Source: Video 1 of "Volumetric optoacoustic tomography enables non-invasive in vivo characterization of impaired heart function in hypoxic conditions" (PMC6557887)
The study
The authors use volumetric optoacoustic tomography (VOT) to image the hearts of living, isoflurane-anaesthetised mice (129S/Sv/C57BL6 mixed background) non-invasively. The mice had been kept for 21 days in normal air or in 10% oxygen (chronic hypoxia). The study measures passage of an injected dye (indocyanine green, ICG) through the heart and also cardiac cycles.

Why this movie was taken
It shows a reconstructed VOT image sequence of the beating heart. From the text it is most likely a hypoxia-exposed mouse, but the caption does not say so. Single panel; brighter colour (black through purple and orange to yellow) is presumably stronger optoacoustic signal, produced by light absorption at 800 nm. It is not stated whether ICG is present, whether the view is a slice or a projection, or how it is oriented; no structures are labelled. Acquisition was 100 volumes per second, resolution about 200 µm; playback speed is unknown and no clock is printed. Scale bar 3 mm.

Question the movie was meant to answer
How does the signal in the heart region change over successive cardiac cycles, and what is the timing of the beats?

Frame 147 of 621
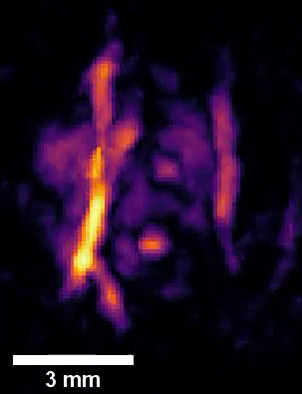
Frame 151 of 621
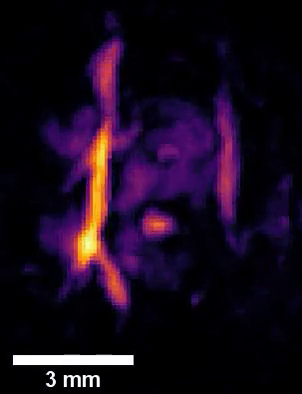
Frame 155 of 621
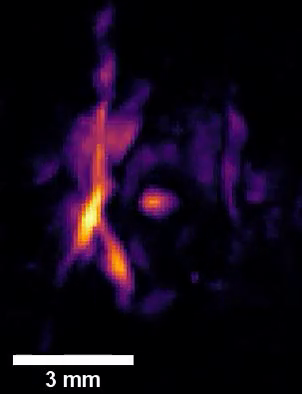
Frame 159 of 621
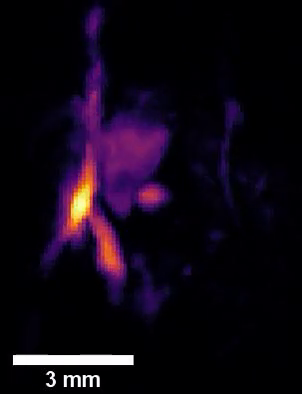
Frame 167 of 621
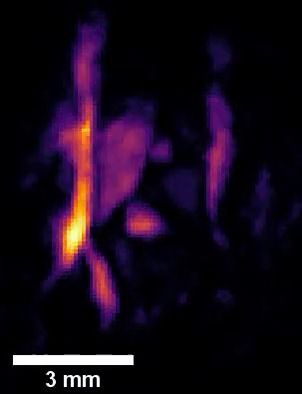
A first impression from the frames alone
The pool empties in two steps around the rest, as an atrium would, so the pool may be an atrium and the rounded patch a ventricle. Seen: in long cycles the full pool drops within a few frames to a narrow upper lobe, holds there (about 357-371 and 567-583), disappears completely when the rest ends (373, 585), then refills over about 6-8 frames. The rounded patch is already present during the rest (89, 567), is prominent when the pool is gone (54, 125, 550) and fades as the pool refills. Known: an atrium is fullest at the end of ventricular systole, empties partly in early diastole, stays level in diastasis, empties again when it contracts, then refills during ventricular systole. In fast beats diastasis shortens, so the two steps merge. Inference: this order fits the pool as atrium and the rounded patch as ventricle. A ventricle would be expected to rest filled, not nearly empty. This would also explain why both lobes grow together, and it would revise my notes, which read the pool's loss as possible ventricular ejection. Twisting of the heart through the imaged region could still mimic it.

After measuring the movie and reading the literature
A mouse heart chamber empties twice per beat
In 6 of 6 slow beats of one mouse heart movie, a bright chamber shrinks, waits, shrinks again and refills, an order that fits an atrium better than a ventricle; none of the six pauses shows a separate on-time squeeze of it, but there is no electrical recording to confirm either point.

An atrium empties in two stages: passively when the ventricle relaxes, then actively when it contracts itself. In slow beats a quiet interval separates them. The first reader saw such a sequence in the bright pool beside the strong vessel and proposed an atrium. The decisive tests, an ECG and three-dimensional chamber volumes, cannot be run on this file, so identity stays inferred.

The sequence is seen. In 6 of 6 long beats the pool and its flank patch lose signal in two steps, and the rounded patch gains at the second. In 14 of 14 short beats the steps merge. The full phase (9.5 frames) and the gap from second loss to refill (9.2 frames) barely change with beat length; the rest between the losses absorbs the difference (slope 0.89, r 0.97). At a probable 10 ms per frame these phases last about 95 and 92 ms.

An atrium would behave this way. A ventricle should spend the rest mostly filled, whereas the pool is largely empty; the rounded patch is better filled then and highest after the second loss.

Several measurements limit this reading. The flank brightens during the first loss, so part of that step is a sideways shift. In two of the five longest rests the pool tip keeps draining. A wide pool box hardly registers the second step. The summed fall at that step is small in 2 of 6. The 92 ms delay is long for a mouse. Motion alone keeps about 20%; I give the atrial reading about 65%.

All three figures were viewed. Fig. 3C plots atrial voxels that stay high through a pause and dip before the ventricles, as the flank does. The paper does not describe two-step emptying, and no plotted trace resembles the pool. Its outlines could also place the pool over ventricle if the views match. The nearest paper, from the same group, plots atrial and ventricular signal without pauses. Two-stage atrial emptying is standard physiology.

What may be new concerns the pauses, which the authors attribute to possible heart block with a steady sinus rate. An on-time atrial contraction should then appear early in each pause. There the flank and remnant fell in 0 of 6 pauses; both rose. The flank fell before the next refill in 6 of 6 and in 14 of 14 short beats. Pauses last 1.27-1.90 normal beats. If the chambers are right, delayed atrial beats fit better, in this one movie. A weak blocked contraction hidden under early emptying, or an early one inside the full phase, is not excluded.

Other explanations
1. Twist or sideways motion alone. For: flank brightens as the pool retracts; the edge slides in the kymograph; the authors read their traces as wall motion. Against: pool and flank dim together at step 2 in 6 of 6, and their sum falls at both steps in 6 of 6. Signal in a projection or slice is not volume, so this is not closed. About 20% as the whole explanation; very likely contributes to step 1.

2. Pool is a ventricle: step 2 starts ejection, the 92 ms gap is systole, refill is early filling. For: both fixed times are plausible; the Fig. 3C layout might place it there. Against: it would have to lose most of its signal after filling and rest partly empty. About 10%.

3. Pool is an outflow tract or great artery. Against: it vanishes before ejection together with the flank. About 4%.

4. Display scaling, breathing or splicing. Against: vessels stay put, regions change in opposite directions at the same frames, breaths are excluded. About 1%.

5. For the pauses only: step 1 is, or hides, a blocked on-time atrial contraction (heart block). For: the projected on-time moment falls within about 2 frames of step 1 in the five cycles projected, where early emptying could mask a weak squeeze; the authors report periodicity across pauses. Against: on-time flank and remnant falls 0 of 6 (both rise), against flank falls in 14 of 14 short beats by the same measure. About 25%. A blocked early atrial beat inside the full phase was not tested.

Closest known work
Nearest: PMC4486932 (opened), same group: in vivo mouse heart optoacoustics at 50 Hz, two thoracic vessels and LA, LV, RV labelled, left atrial and left ventricular signal plotted as blood volume changes. Same: atrial and ventricular signal through the beat. Differs: no pauses, and no rest phase or second emptying step in the passages read; its figure was not visible to me. Left as new: the two steps separated in slow beats, and the missing on-time step in pauses.

PMC11165471 (opened in part): embryonic mouse optoacoustics with atrial contraction timed; embryos, no pauses.

PMC6148063 (opened in part): isolated mouse heart, valve and wall traces; no atrial two-step in the passages read.

PMC3874752 (opened in part): human MRI with passive and active atrial emptying; the same physiology is already known.

PMC10063441 (opened in part): mouse PR 44 ms, no sinus arrhythmia or heart block under isoflurane/fentanyl. Used for timing; its lack of sinus arrhythmia does not favour anaesthesia alone as the cause of pauses.

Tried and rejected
The automatic pool-edge trace failed in many beats and was not used. Cross-correlation of the pool between full and rest gave a large shift with poor fit (error about 0.56), so it cannot separate shift from emptying. A wide pool box under-reports step 2; a narrow remnant box, the flank and the pool-plus-flank sum were used, and checked with four shifted box positions. The 478-516 cycle gave a spurious 26.6-frame delay from the breath and was excluded, as was the 131-187 stretch. My earlier wording that the same measure detects every atrial step is narrowed to the counts of a check. Searches for mouse atrial volume curves and arrhythmia in chronically hypoxic mice gave no closer match.

